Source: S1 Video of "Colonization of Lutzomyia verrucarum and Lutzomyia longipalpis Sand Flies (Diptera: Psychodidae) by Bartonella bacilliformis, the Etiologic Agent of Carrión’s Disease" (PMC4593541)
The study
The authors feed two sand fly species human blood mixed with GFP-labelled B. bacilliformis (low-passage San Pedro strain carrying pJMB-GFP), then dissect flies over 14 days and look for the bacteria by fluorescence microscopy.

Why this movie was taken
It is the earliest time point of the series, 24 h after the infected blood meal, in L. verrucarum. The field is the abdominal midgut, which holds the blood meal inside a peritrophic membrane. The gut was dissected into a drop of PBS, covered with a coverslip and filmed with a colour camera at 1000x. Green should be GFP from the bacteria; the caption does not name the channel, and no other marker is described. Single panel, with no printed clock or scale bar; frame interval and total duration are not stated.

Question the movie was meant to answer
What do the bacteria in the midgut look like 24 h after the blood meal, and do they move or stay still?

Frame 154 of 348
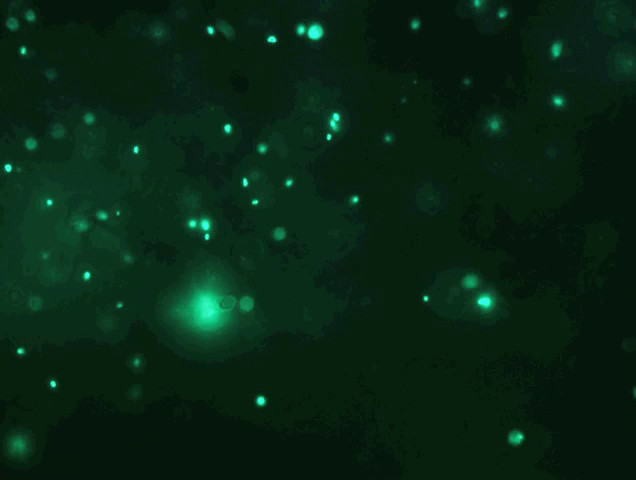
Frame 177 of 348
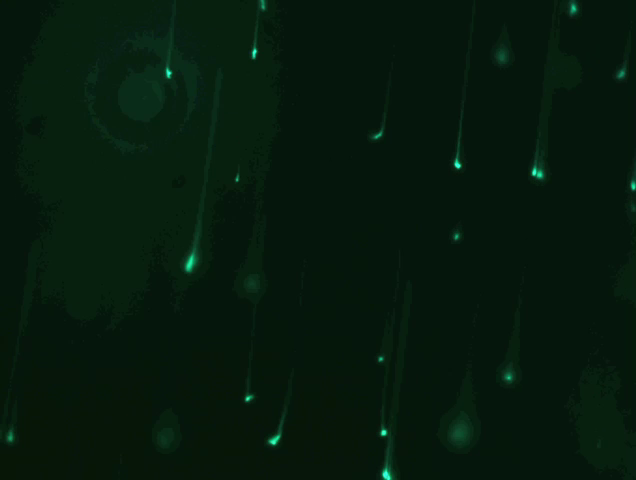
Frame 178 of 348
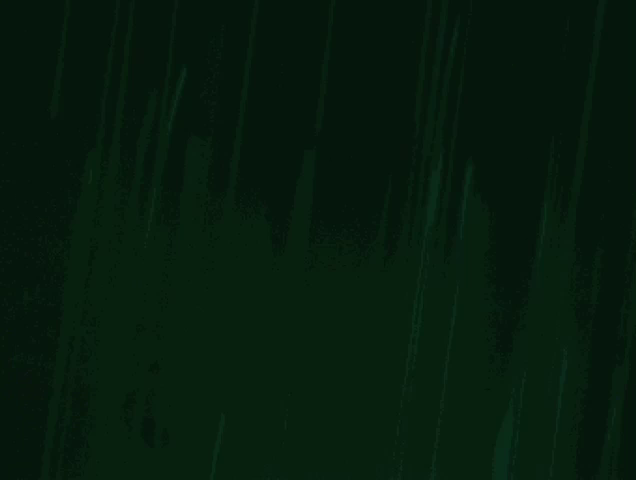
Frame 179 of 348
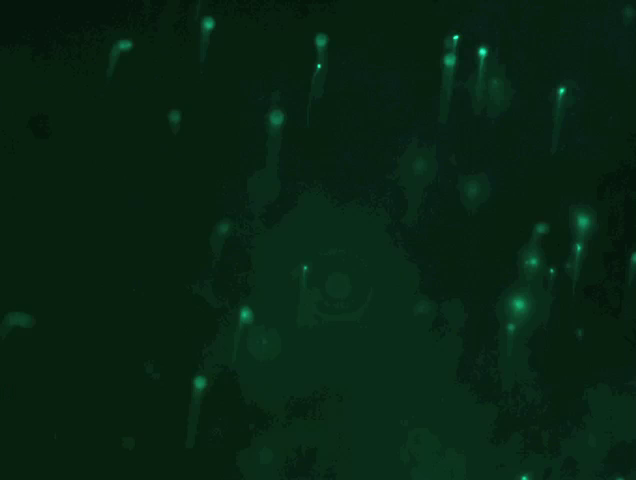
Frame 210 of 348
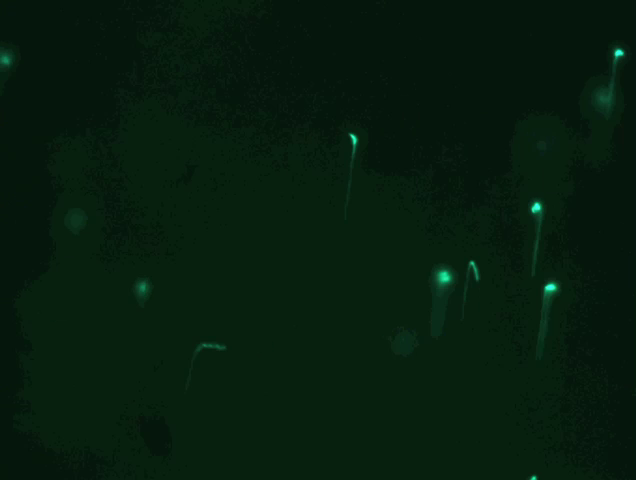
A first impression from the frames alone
The moving share is higher where bacteria are few. Seen: from rough counts, only a small minority of sharp cells change place in crowded views, against about a third to more than half in sparse ones. Inference: meal material may trap cells in the crowded places while motile cells escape into open fluid. If so, motility would sort the population during exit from the meal. The number of regions is small, focus changes inflate counts, and dissection may have created the sparse regions.

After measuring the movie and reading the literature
Swimmers' share rises where still bacteria are few
In one opened sand fly gut, a larger share of the bacteria moves where there are few of them, mainly because far fewer stationary bacteria are there; whether swimmers are also truly more numerous there is unsettled.

What cannot be tested comes first. There is one gut, already dissected into PBS under a coverslip, no non-motile strain, no label for membrane or meal, and no track of a cell leaving trapped material. Cause is therefore open.

The reader's count is real in this movie. After removing stage shift and focus jumps, 145 frame pairs in 22 stretches remain. In the named crowded fields 4-11% of sharp bacteria change place (for example 248 of 2460 cell-frames at 15-61); in the sparse ones 24-70% do (39 of 65 at 172-176). The share falls with cell number in four detector settings (rho -0.71 to -0.79) and when merged into 14 stage blocks (-0.75). Overlays show swimmers beside stationary cells, and injected movers are recovered alike (0.99 and 0.94). Sparse swimmers move in scattered directions, so flow is unlikely.

Most of the difference is in the stationary cells. Their number runs from 2.5 to 57 per field, that of movers from 0 to 9.8, without a clear link to total count (rho -0.26, p=0.24). Shuffling movers among regions still gives rho -0.48 to -0.62, because stationary cells sit in the denominator.

My first version called the swimmer number constant; a further test weakens that. Over 22 stretches movers decline mildly with stationary cells (slope -0.32, -0.55 to -0.10), and clearly streaked movers are 2.4 per sparse against 1.2 per dense field (rho -0.49, p=0.021). Much of this comes from late crowded fields with almost no swimmers (7 of 360 at 292-311). Before frame 290 all movers show no trend, though streaked ones still lean that way (p=0.087). The shuffle test is likewise borderline, p 0.085-0.10 in three settings and 0.015 in one. Within fields, swimmers show no consistent avoidance of stationary cells.

Sparse places without swimmers exist too: 0 of 24 at 99-100 and 2 of 25 at 107-109. The other two movies have no comparable sparse fields; within S2 the denser place has the higher share.

The paper states that bacteria at 24 h are highly motile and also appear to adhere to the inner membrane, without counts; Fig 2 shows dense and sparse areas as stills. Sorting by motility in a gut was shown with mutants in zebrafish Vibrio (PMC7112236). What is left is a count in one gut: a true ratio, mainly set by patchy stationary cells, with a possible mild excess of swimmers outside them. Trapping and escape stay unproven.

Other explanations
1. Real enrichment of swimmers in sparse places (trapping or escape). For: streaked movers rho -0.49, p=0.021, N=22; slope -0.32; longer mover images, 14.4 v 12.3 px. Against: 0/24 moving in sparse 99-100 and 2/25 in 107-109; no all-mover trend before 290; no cell seen escaping. Within-field neighbour counts mixed: 1.84 v 1.86, 1.43 v 0.97, 1.17 v 1.55 random; the last fits avoidance of stationary cells. About 20%.
2. Regional or time difference unrelated to density: crowded 292-311 holds 7/360 movers (1, 4 and 2 of 58, 183, 119) against about 10% earlier, and removing late stretches removes the all-mover trend. About 10%, and contributes to the first reading.
3. Focus or depth sampling. For: defocus alone cut sharp cells from 42 to 13 and made 14-19 false movers. Against: filtered pairs keep the trend; total blobs are also few in sparse fields (14-48 v 67-100). About 8% as main cause.
4. Flow or missed detections: incoherent directions in sparse fields, equal recovery of injected movers. About 2%.

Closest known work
PMC7112236 (opened, passages): nearest. Zebrafish gut Vibrio: motile cells planktonic, non-motile or non-chemotactic mutants aggregated and trapped in the lumen, cells switched off segregating from motile ones. Same: spatial separation by motility in a gut. Differs: intact living host, mutants, planktonic fraction not moving share v local density.
PMC4593541 (source, opened): motile and adherent bacteria at 24 h, words only.
PMC8755817 (opened, passages): E. coli strain motility and surface adhesion in vitro.
PMC6434794 (opened, passages): B. bacilliformis flagella and motility linked to erythrocyte adherence; no gut spatial data.
Left as new: only counts of moving share against local density for B. bacilliformis in one dissected fly gut. Ten searches found no such count.

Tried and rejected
Unfiltered counts: focus jumps make false movers (frames 109, 261, 299, 325). My first wording, 'swimmer number is constant': weakened by the streaked-mover count and bootstrap slope. Flow in sparse fields: rejected; weak coherence in some crowded runs remains unexplained. Detection bias: rejected. Within-field avoidance: inconsistent. One strong stretch driving it: dropping 172-176 leaves the all-mover slope -0.29 (-0.50 to -0.05) and null p 0.15. Physical speeds: no frame interval or scale.

